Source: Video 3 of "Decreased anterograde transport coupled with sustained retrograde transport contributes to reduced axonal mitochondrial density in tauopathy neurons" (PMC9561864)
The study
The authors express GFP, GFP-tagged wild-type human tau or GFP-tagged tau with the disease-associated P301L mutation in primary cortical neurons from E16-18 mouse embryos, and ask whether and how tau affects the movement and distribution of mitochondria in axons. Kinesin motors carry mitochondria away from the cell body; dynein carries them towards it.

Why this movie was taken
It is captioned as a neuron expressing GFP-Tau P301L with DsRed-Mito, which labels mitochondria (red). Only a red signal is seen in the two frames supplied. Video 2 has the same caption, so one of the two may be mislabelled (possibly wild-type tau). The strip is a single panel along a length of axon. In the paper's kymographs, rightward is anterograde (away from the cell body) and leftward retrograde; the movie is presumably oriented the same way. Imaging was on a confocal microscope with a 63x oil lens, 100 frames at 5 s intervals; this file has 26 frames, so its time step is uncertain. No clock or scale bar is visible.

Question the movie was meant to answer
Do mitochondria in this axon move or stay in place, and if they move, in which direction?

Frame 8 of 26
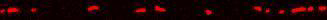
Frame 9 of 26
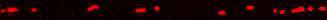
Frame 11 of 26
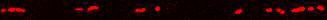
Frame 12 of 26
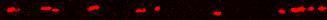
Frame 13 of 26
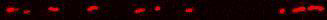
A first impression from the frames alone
Two successive entrants follow the same two-step route to the same off-axis stop, while two others bypass it. The second entrant (frames 8-10) and the third (frames 15-23) first land at nearly the same spot, then step to nearly the same second spot and halt, for about 2 and 8 frames. There both lie to one side of the line followed by other mitochondria. The first and fourth entrants (frames 5 and 24-25) run along the opposite side without halting. When the third mitochondrion reappears as the small one left behind (frames 25-26), it has returned to the main line. The notes treat the third pause as an isolated event with unknown cause. A repeated, sideways stop suggests a fixed structure such as a varicosity, presynaptic bouton, branch stub or separate microtubule bundle with a local calcium or tau signal. The repeat is seen; the structure is inferred.

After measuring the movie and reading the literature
Mitochondria halted on an axon bend, not sideways
Two mitochondria in one nerve fibre halted at about the same spot, one after the other, and the spot looked 'sideways' only because the fibre bends there, as the paper's own green image of the same axon shows.

What cannot be tested comes first: there is no marker for synapses, microtubules or calcium, and the movie has no green channel, so the cause of the halts stays open.

In this axon, mitochondria cross a long stretch without residents. The first reader saw two of them, in turn, appear at one place near its distal end and then halt at a second, displaced to one side, while two others passed opposite. A bouton, branch stub or separate track was suggested.

The repeat along the axon is seen, in two mitochondria of one axon. The second entrant sits at x 257.6 and then 249.5; the third at 257.4 and then 247.5-250.5. The first halt is one interval long, the second eight frames.

The sideways part is a bend. Fig. 1A contains this recording, labelled wild-type tau, with a green image of the axon, which rises to a crest at x 250-255. Of ten halted detections, nine lie within 0.7 pixel of that line and one is two pixels off; against a straight chord they would sit three pixels to one side. The mitochondria said to bypass them were photographed in the trough, and none was sampled at the crest. Evidence against a perfect fit: the line was read by eye from one time point, and the resident at x 259, the merged blob of frame 24 and the small mitochondrion of frames 25-26 lie 1.6-3.2 pixels below it. Mitochondria can thus sit off the line, but the halted ones did not.

Why two halted there is undetermined. The stops alone would match by chance in 10-43% of simulations; stops and preceding samples together in 0.5-17%, depending on assumptions chosen afterwards. Two or three passages crossed without halting. No swelling or branch is visible in the green strip, at low resolution. A candidate repeat in the GFP control did not survive viewing, so no repeat is shown in the two other movies.

Site-specific pausing is documented: sixteen mitochondria in one zebrafish axon region slowed at discrete foci, including free segments, and vesicles pause at fixed microtubule ends. The source paper's kymograph displays both halts, without comment in the passages read.

I conclude that the offset is axon shape (about 93%) and that the repeat is either a small instance of known site-specific pausing or chance. Whether bends favour pausing is an untested idea resting on two mitochondria.

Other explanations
(a) On-axis pause site (microtubule ends, the bend itself, local signal): about 45%. For: both halts and both preceding samples agree; this joint match occurs by chance in 0.5-8% of simulations with 5-30 px approach steps and 1-17% with 5-15 px (post hoc and dependent on assumptions). Against: up to three crossings of x 250 show no halt (frames 4-5, 10-11, 24-25; identities inferred, so two if entrant 2 reversed in frames 10-11). (b) Coincidence: about 45%. The stop match alone arises in 10-43% of simulations with 3-6 pauses; one of the two halts is a single interval. (c) Varicosity, bouton or branch stub: about 7%; no swelling or stub is visible at x 250 in the green strip, but resolution is low. (d) Separate lateral bundle: about 3%; halts lie on the green line. A bundle inside the axon's width, about 4-5 px, cannot be resolved.

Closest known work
PMC6579510 (opened) is nearest: 16 mitochondria tracked through one zebrafish axon region slowed at discrete foci, many at stationary mitochondria and others on free segments, with cytoskeleton or calcium suggested. Same: different mitochondria slow at one place. Differs: in vivo, millisecond tracking, no tau, no bend. Left as new here: only the location of two halts on a bend crest, untested. PMC7873188 (passages): synaptic vesicle precursors pause at fixed microtubule ends in C. elegans. PMC3215736 (passages): tau-dependent mitochondrial pausing overall, not site-specific.

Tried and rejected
Stage drift (residents stable). Compression alone as the offset (about 3 px in ten frames, matching the green line). Lateral track or side pocket (9 of 10 detections on the green line). Entrant 1 on the opposite side (subtraction places it above the resident). Repeat in the GFP control (first counted from a check, withdrawn after viewing). Chance: not rejected, though the joint match makes it less comfortable than the stop match alone. Tau-specific effect: no support and not testable from one axon.

